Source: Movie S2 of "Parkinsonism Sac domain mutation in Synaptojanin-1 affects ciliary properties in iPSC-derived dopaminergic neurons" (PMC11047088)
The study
The authors differentiate human iPSCs into dopaminergic neurons and ask what Synaptojanin-1 (SJ1), a phosphoinositide phosphatase enriched at synapses, does in them. They compare control neurons with SJ1 knockout neurons and with neurons carrying the knock-in R258Q mutation (SJ1 RQ KI), which causes early-onset Parkinsonism and selectively removes the activity of the Sac1 phosphatase domain.

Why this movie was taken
Dopaminergic neurons have intrinsic pacemaker activity that depends on voltage-gated calcium channels, so the authors recorded spontaneous calcium signals. This movie shows live SJ1 RQ KI neurons (KOLF2.1 iPSC background) loaded with the calcium dye Fluo-4 (white, brighter when calcium rises). No stimulus is described. Single panel, spinning-disk confocal. The caption gives one frame every 500 ms over 1 min, displayed at 10 frames/s; the file has 68 frames, fewer than that implies, so the exact time span is uncertain. No clock is printed. Scale bar 10 µm. Movie S1 is the matching control.

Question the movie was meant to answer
What spontaneous calcium activity, if any, do SJ1 RQ KI dopaminergic neurons show, and in which cells?

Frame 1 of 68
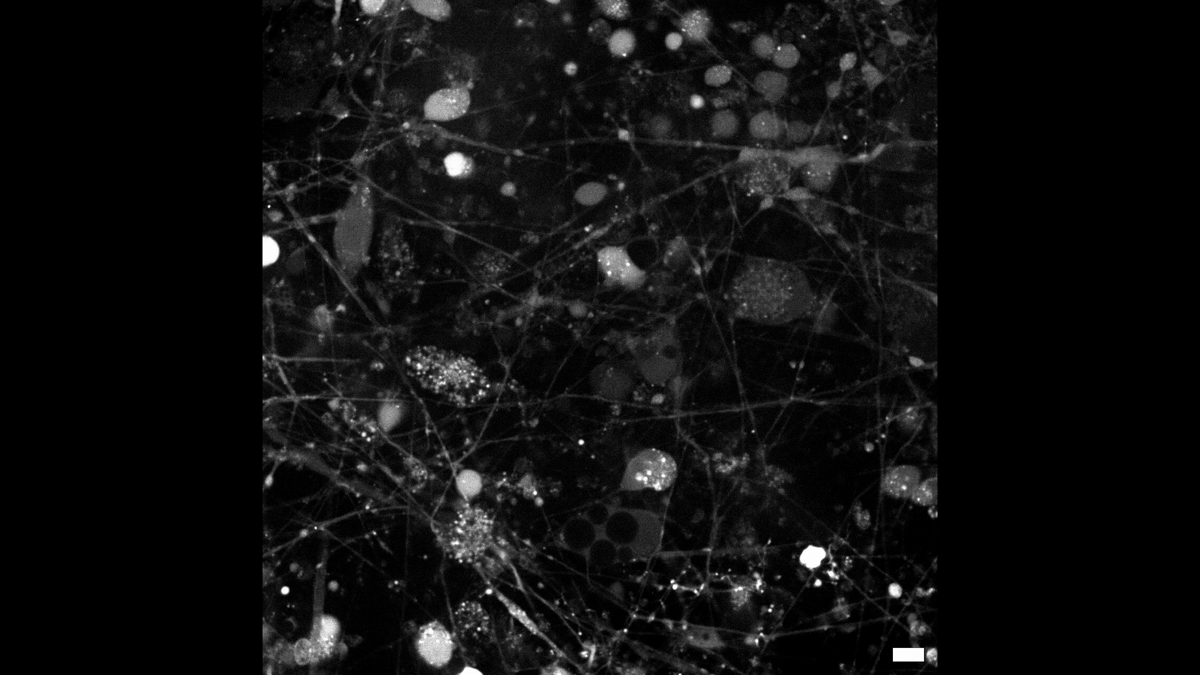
These are human dopaminergic neurons in a dense culture, with cell bodies linked by a mesh of thin, partly beaded axons and dendrites. Dopaminergic neurons normally pace themselves: voltage-gated calcium channels, notably L-type Cav1.3, help drive rhythmic depolarisation, and each burst of firing lets calcium into the soma and neurites before pumps and exchangers clear it. Fluo-4 reports that cytosolic calcium. Here the R258Q mutation has disabled the Sac1 domain of SJ1, leaving its 5-phosphatase domain to act on PI(4,5)P2. The recording asks whether neurons with this phosphoinositide defect still generate spontaneous calcium rises. At two frames per second, slow or bursting transients should be visible, but individual spikes would blur together.

One frame gives only a baseline. Some somata are evenly filled and bright while others are dim, but Fluo-4 is not ratiometric, so this may reflect dye loading or cell thickness as much as resting calcium. Several cells are packed with bright puncta, probably dye trapped in organelles or autofluorescent lysosomes, which need not follow cytosolic calcium. The few saturated, rounded bodies are probably dying cells that have lost calcium control, and one soma holds large dye-excluding vacuoles, perhaps a sign of stress. Active neurons will be those whose signal rises and falls.

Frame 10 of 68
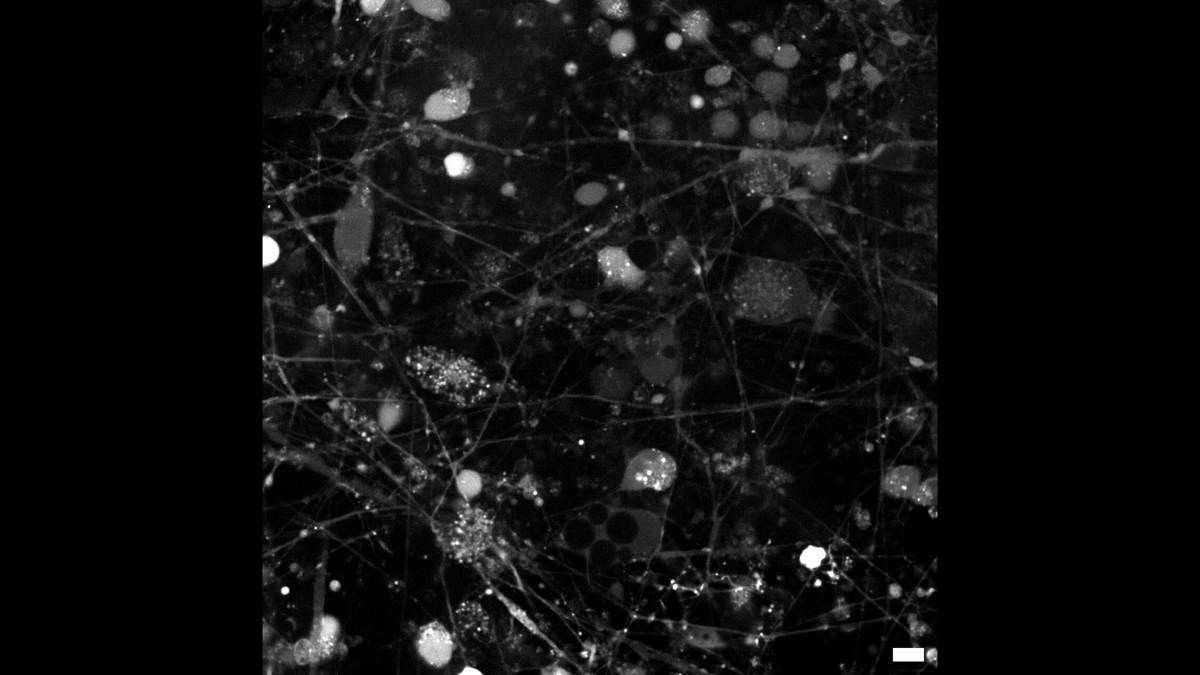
The neuronal somata stay at their baseline calcium over this stretch, roughly 4 to 5 s if the captioned frame interval holds. No soma shows a clear rise and decay: the evenly filled somata, the large pale neuron and the vacuolated cell keep nearly the same Fluo-4 signal. Slow bursts may be separated by longer gaps, and steady low-rate firing could give a nearly flat dye signal, so this does not show that pacemaking has failed.

Two small compartments do change. A rounded body about 4 µm across, some 25 µm from a saturated, probably dying cell, loses about 40% of its signal while its neighbours hold steady. That argues against focal drift and suggests pumps and exchangers are clearing a calcium rise that began before the recording. A swelling on a thin neurite beside the large pale neuron does the opposite: its signal starts to climb in the last few frames and is about 40% up by frame 10, with the nearest soma unchanged. This is probably local calcium entry or store release in a varicosity.

The puncta inside several somata barely change, which fits dye in organelles or autofluorescence rather than cytosolic signalling.

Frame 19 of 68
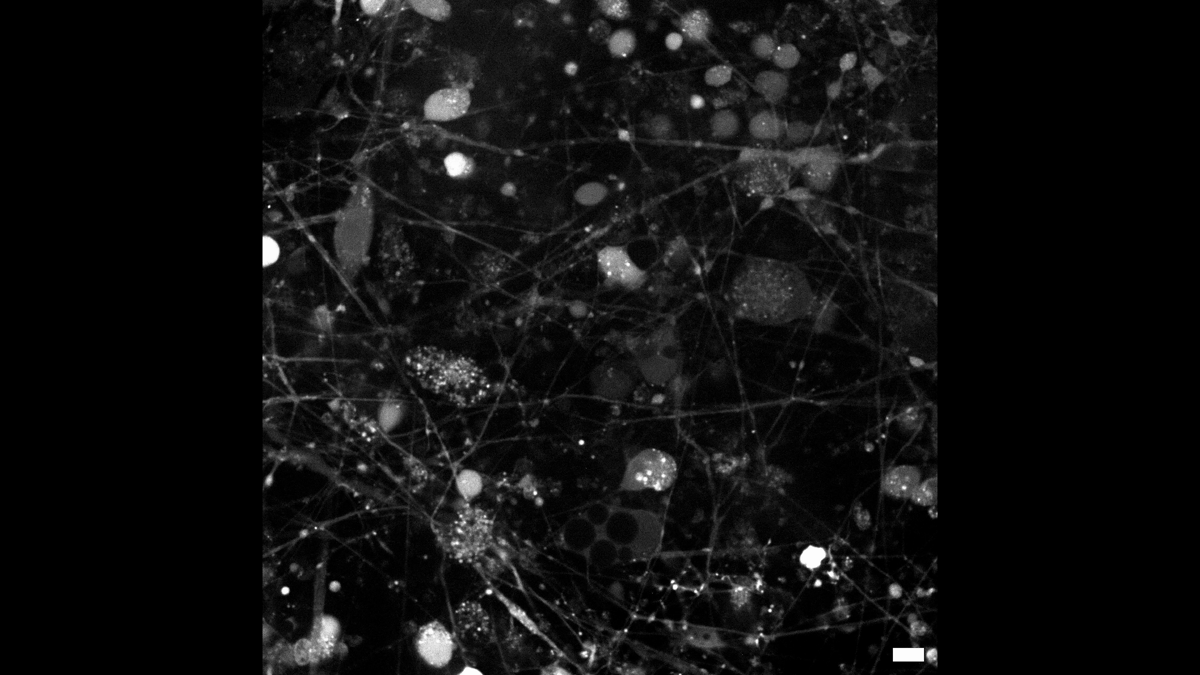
A neurite swelling completes a calcium transient while the somata remain quiet. The varicosity beside the large pale neuron peaks at frame 11, about 60% above its starting level, and is mostly cleared by frame 19, about 4 s later at the captioned interval. The neurite on either side brightens with it over about 5 µm and then fades, as expected if calcium spreads or enters along a short stretch of shaft. Beyond about 10 µm the shaft is flat, and so is the nearest soma, so this is a local event rather than a signal invading the whole cell.

The small rounded body that was clearing calcium reaches a low level and then rises again by about a quarter in one frame, at frame 18. It is smaller than the level it started from, but abrupt, and its neighbours do not share it. This supports repeated calcium loading.

No soma shows a rise and decay, including the small round neuron above the puncta-filled cell. About 9 s of somatic silence makes frequent, large bursts unlikely and excludes a culture-wide synchronous burst. Regular single-spike pacemaking is still possible: midbrain dopaminergic neurons fire regularly at about 1 to 4 Hz [PMC7564460], and such small oscillations could merge into a steady signal at this sampling.

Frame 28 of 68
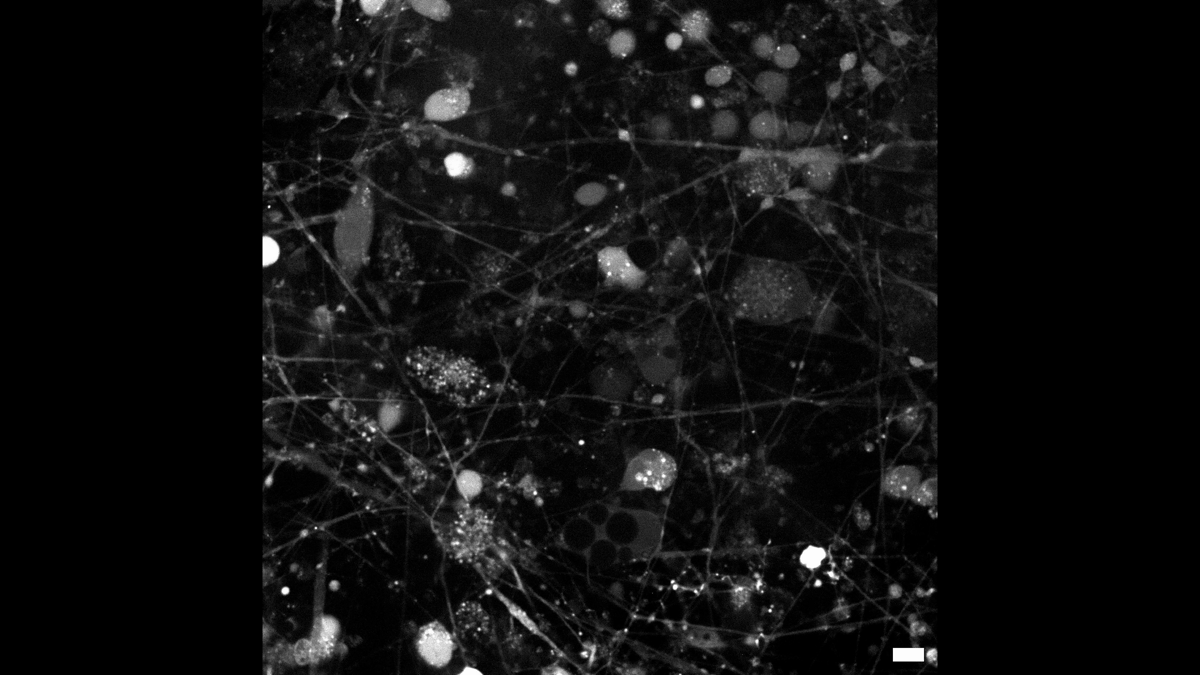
The neurons stay silent at the soma for another stretch, taking the quiet to about 13 to 14 s at the captioned interval. The small round neuron and the cells clustered near the thick neurite bundle hold their Fluo-4 levels. The spindle-shaped soma creeps up by a few per cent without a sharp onset, which could be slow calcium gain or slow focal drift, not a burst. The small rounded body clears the calcium from its last rise and returns to a low level.

The neurites carry cargo but no calcium wave. One bright punctum runs steadily away from the small round neuron along a thin neurite, covering about 9 µm here, close to 2 µm/s at the captioned interval. A single compact spot moving at constant brightness is an organelle, probably motor-driven and perhaps a dye-filled endolysosome, so this neurite's transport still works.

A large burst in a soma typically leaves calcium raised for a second or more, so bursts are unlikely to have slipped between frames. What remains is low excitability, weak calcium entry, low-rate firing below detection, or bursts spaced more widely than this. The stretch alone cannot choose among these or attribute the quiet to the lost Sac1 activity.

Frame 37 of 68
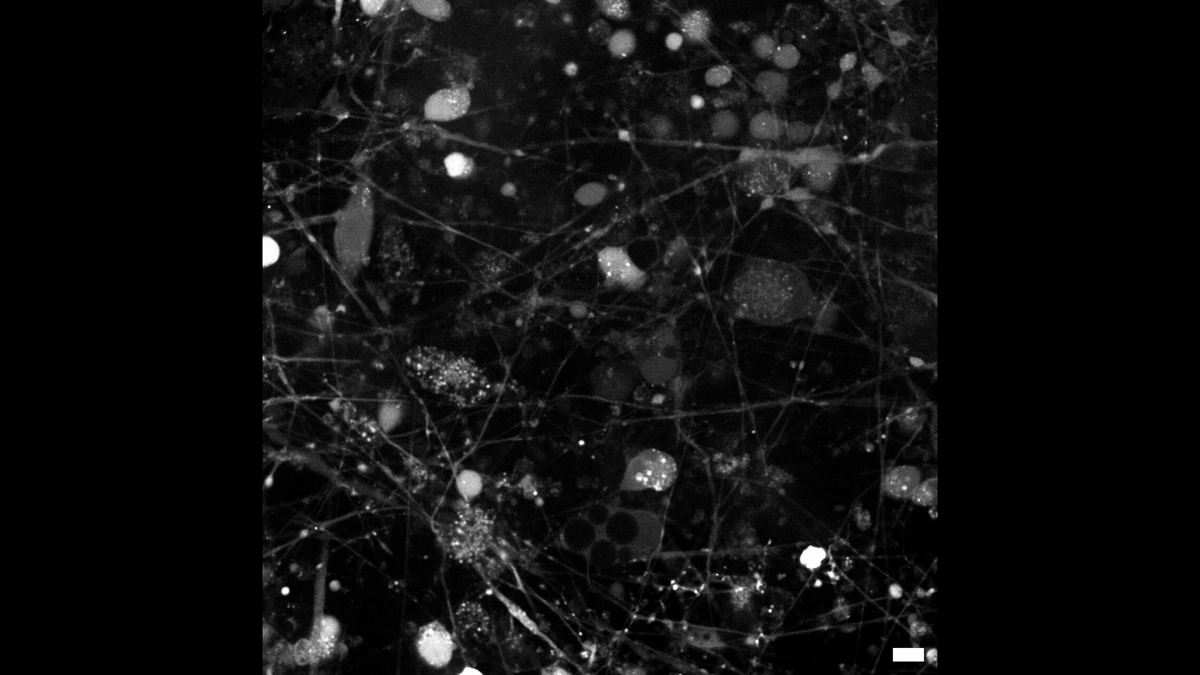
Two separate compartments take up calcium in this stretch while the somata stay flat. The small rounded body some 25 µm from the saturated, probably dying cell roughly doubles its Fluo-4 signal within about two frames, peaking at frames 33 to 34, and is still well raised about 2 s later at the captioned interval. This is its largest rise so far and comes about 15 frames after the smaller one at frame 18. The abrupt onset, with neighbours unchanged, argues against focal drift.

At about 4 µm across, it is probably a neurite swelling, a bleb or a small cell fragment rather than a healthy soma. A burst opening voltage-gated channels could cause such a rise, with slow clearance keeping it up, but so could store release or a briefly leaky membrane.

Elsewhere, a process 3 to 4 µm wide, probably a proximal dendrite, brightens along about 15 to 20 µm of its length, reaching roughly 60 to 70% above baseline by frames 36 to 37. The whole segment rises almost together and does not move, so this is probably calcium entering along the shaft rather than a wave creeping through it or a passing organelle. The rounded body beside it and the bright cells at its base do not follow.

The larger somata therefore remain silent, and what activity there is sits in small compartments and a neurite segment.

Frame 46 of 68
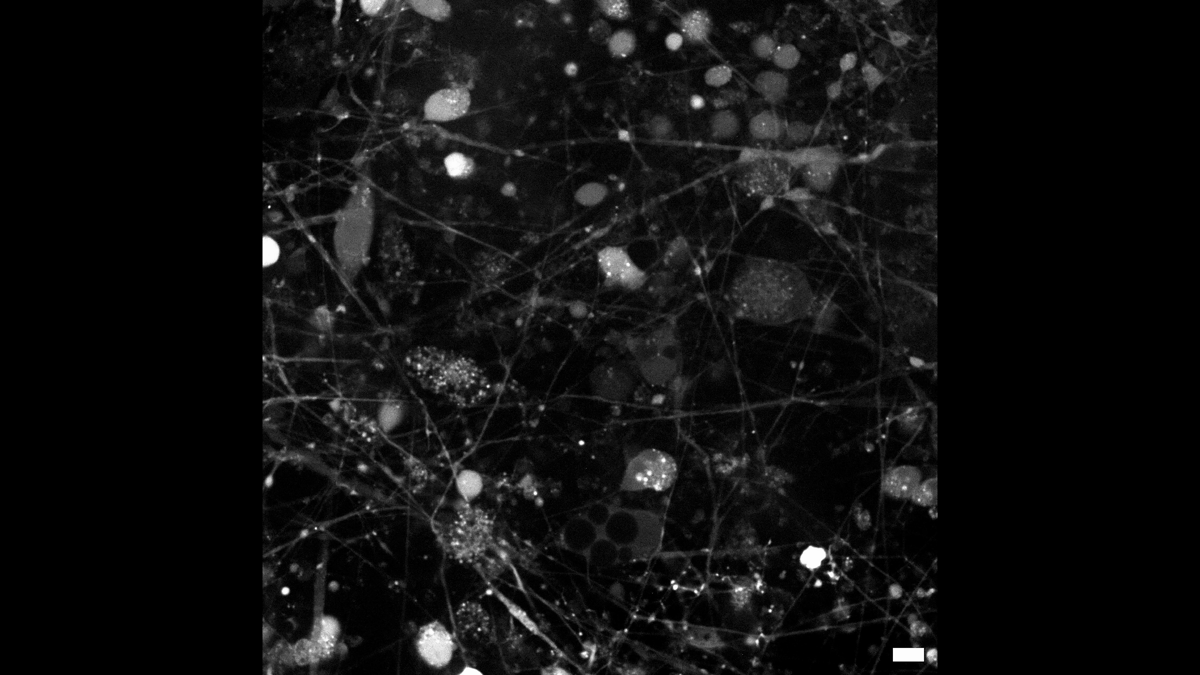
Both active compartments are now clearing the calcium they took on, at very different speeds. The thick process drops back to near baseline by about frame 39, along its whole bright segment and within about 1 s at the captioned interval. Its brief event, some 2 to 3 s in all, fits entry that stopped and was quickly pumped out or diluted, though the fall being faster than the rise is unusual for a single burst of spikes.

The small rounded body falls smoothly from frame to frame and has lost more than two thirds of its rise by frame 46, with a time constant near 5 s, while the bodies around it hold steady. A sharp rise followed by gradual decay is a true calcium transient. It makes a permanently leaky membrane unlikely and shows that calcium can still be removed or sequestered there. Such a small compartment, with much membrane for its volume, would usually clear a brief pulse quickly, so the slow fall suggests prolonged entry, store release or weak extrusion, with dye buffering adding some delay.

The focused neuronal somata stay flat, including the small round neuron above the puncta-filled cell. The activity remains local, not a pacemaker rhythm shared by these neurons.

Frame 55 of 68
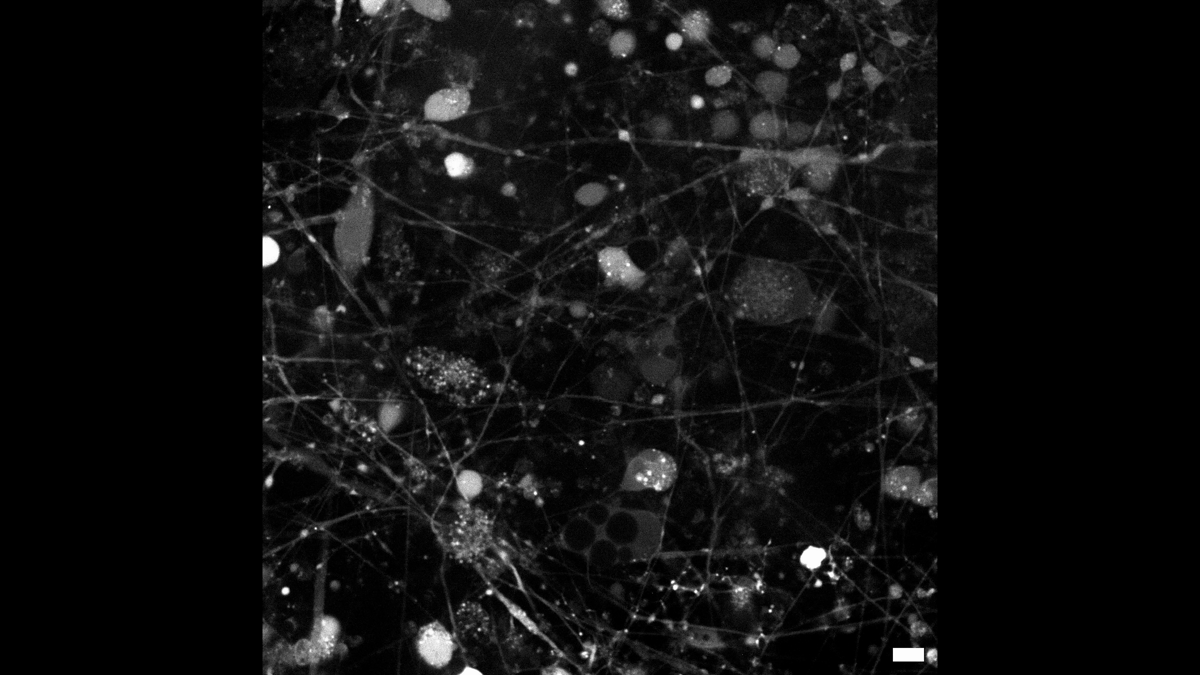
The neurons are quiet again, with no focused soma showing a Fluo-4 rise and decay. The small round neuron, the puncta-filled cell beneath it and the large pale neuron hold their signal to within a few per cent. The spindle-shaped soma sits about a quarter above its starting level, reached by slow creep and with no transient, so it is either gaining calcium gradually or drifting into focus.

The small rounded body finishes clearing and settles at its lowest level. A bump of only a few per cent just after frame 46 is too small to count as a new event. Its two rises so far came about 15 frames apart, so by that spacing another was due in this stretch and did not come: the compartment is not a regular oscillator.

Another loose round body, beside the thick process, has lost more than half of its peak signal since early in the movie. It jiggles as it fades and shows no sharp onset, so dye loss or movement out of the focal plane is as likely as calcium clearance.

The somata have now lacked bursts for about 27 s at the captioned interval. Frequent large bursts look increasingly unlikely, though low-rate pacemaking below detection remains possible.

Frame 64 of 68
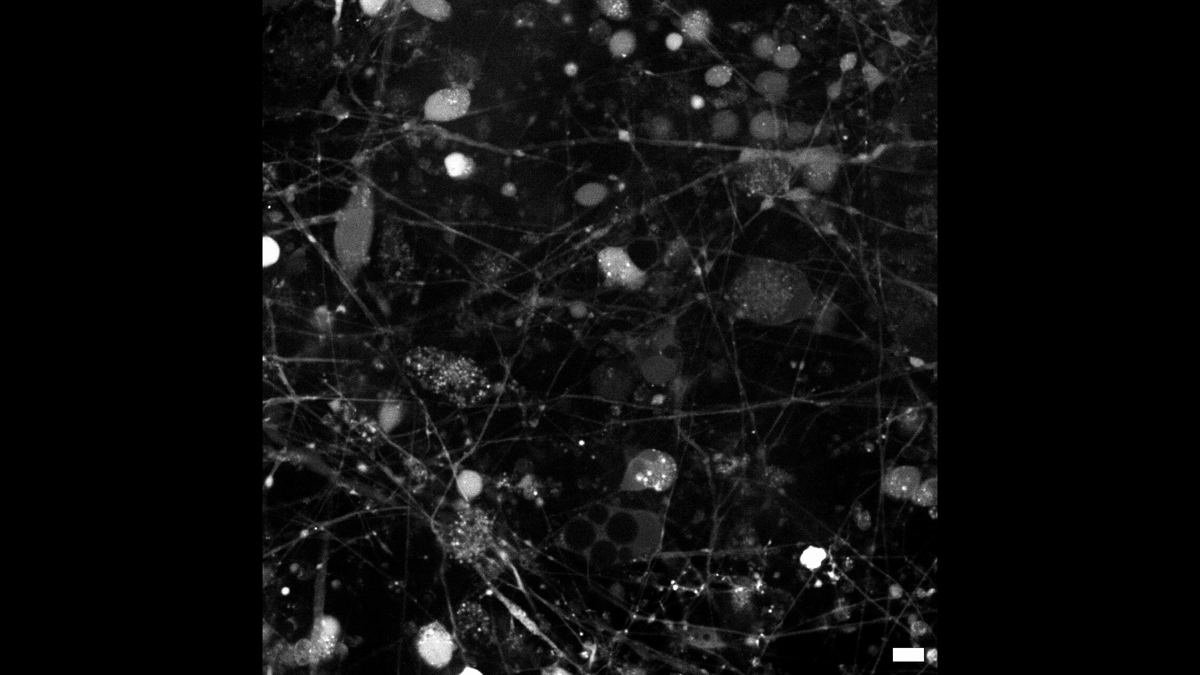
The neuronal somata are still quiet, with no focused soma showing a Fluo-4 rise and decay. The small round neuron and the large pale neuron change by no more than a few per cent, and the small rounded body stays at its low level. The only abrupt change is in a neurite: a bead about 1 µm wide on the process reaching the spindle-shaped soma brightens by about half within two or three frames around frame 61, while the shaft on either side stays flat. This could be a local calcium rise in a varicosity, or an organelle moving into focus.

Most evenly filled somata have now kept their dye and gone without a burst for about 32 s at the captioned interval. This suggests that membranes are intact and that calcium entry and extrusion are balanced, so these cells are quiet rather than failing. The spindle-shaped soma, now about 30% brighter than at the start, is an exception without a transient.

How lost Sac1 activity might cause the quiet is a guess. PI(4,5)P2 modulates voltage-gated calcium and potassium channels, in both directions [PMC3456799], so altered phosphoinositides could lower excitability, but so could immature firing properties. So far the answer is a few brief events in small compartments and neurites, and no detectable somatic bursting.

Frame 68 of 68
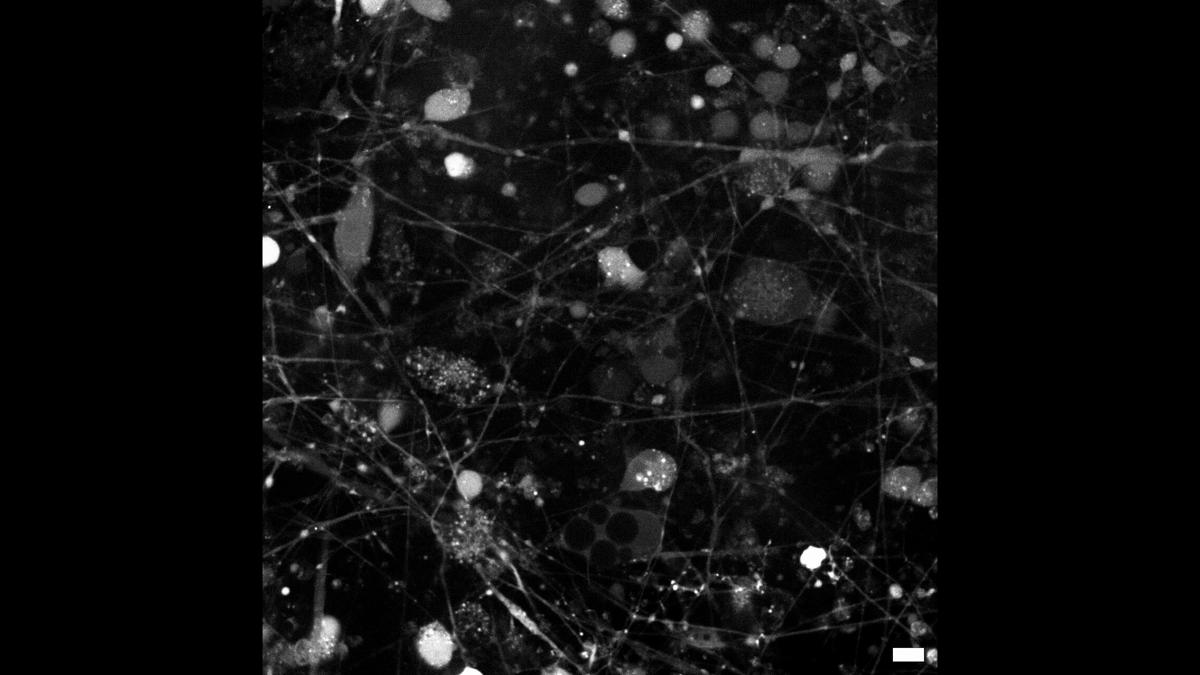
The small rounded body takes up calcium again. Its Fluo-4 signal jumps in the first frame of this stretch, peaks in the next at about 70% above its resting level, and has already started to fall by frame 68, so only the beginning of the decay is recorded. Neighbouring bodies and the neurites beside it do not brighten, which argues against focal drift.

This repeats the larger rise seen about 32 frames earlier, roughly 16 s at the captioned interval. With the smaller rise at frame 18, the gaps are about 15 and 32 frames and the heights differ, so the compartment reloads and clears calcium repeatedly but irregularly. Recurrent bursts of channel opening or store release and refilling could each do this; if it is a detached bleb, it need not reflect neuronal firing.

The focused somata end with no detectable transients. In this field, clear spontaneous calcium activity is confined to small, probably non-somatic compartments: this body, one neurite swelling and one stretch of thick process. Low-rate pacemaking and the mutation's role remain unresolved by these frames.

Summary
Dopaminergic neurons pace themselves: subthreshold and spike-driven calcium channels admit calcium, and pumps and exchangers clear it. Fluo-4 would show bursts as somatic rises followed by decay. At the captioned 0.5 s interval, the 68 frames span about 34 s, though the true span is uncertain. Throughout, no focused SJ1 RQ KI soma showed such a transient. Some somata crept slowly up or down, most clearly a spindle-shaped one that gained about 30%, which may be slow calcium change or focal drift.

Activity appeared instead in small compartments. A rounded body about 4 µm wide faded over the first 10 frames, rose slightly at frame 18, strongly at frames 32 to 33, cleared with a time constant near 5 s, and rose again at frames 65 to 66. A neurite swelling rose from about frame 7, peaked at frame 11 and cleared over about 4 s, together with a few micrometres of adjoining shaft. A process 3 to 4 µm wide brightened along 15 to 20 µm at frames 34 to 38. None of these spread to a soma.

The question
The movie answers this largely for one field. SJ1 RQ KI neurons show sparse, local, unsynchronised calcium rises in a neurite swelling, a neurite segment and one small body of uncertain identity, and no detectable somatic bursts. The control recording (Movie S1) looks very different: judged the same way over its first 68 frames, half of 28 rounded structures at least 5 µm wide rose by more than 10%, against 4 of 81 here, and many control somata fired repeatedly with sharp rises and slower decays. This supports reduced somatic activity in the mutant, but it is one field each, with different density and brightness, and neither frame count matches the captioned minute. The movie cannot exclude low-rate pacemaking, widely spaced bursts or activity in blurred cells, and carries no marker confirming which cells are dopaminergic. Nor can it show that losing Sac1 activity causes the quiet.

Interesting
1. Calcium rises persist in neurites and small compartments while somata are silent. Local channel opening or store release could do this without somatic firing. I am confident of the rises, less so of the identity of the rounded body, whose events come at uneven gaps of about 15 and 32 frames. Longer recordings with a membrane marker, isradipine and, separately, thapsigargin would test the source.

2. One soma keeps several large, dye-excluding vacuoles throughout, and single round dark spaces lie in or against other somata. Swollen endolysosomes are one guess. Synj1 loss and R258Q enlarge early endosomes in other cells [PMC5841278]. Loss of Sac1 activity would be expected to raise PI(3,5)P2 [PMC10166127], whereas giant vacuoles usually follow its shortage [PMC6610096], so that lipid is not an easy explanation. The control field also contains dye-excluding round spaces, so a link to the mutation is unproven. LAMP1 and EEA1 labelling, counted blind in both cultures, would test it.

3. Bright puncta behave in two ways. Those packed in the somata dim steadily, by about 20 to 28% in the two clearest cells, as bleaching or focal drift would do. Others travel: one ran about 34 µm along a thin neurite in 42 frames, about 1.6 µm/s at the captioned interval, so motor-driven transport continues in that neurite. LysoTracker imaging with z-stacks would identify both kinds.

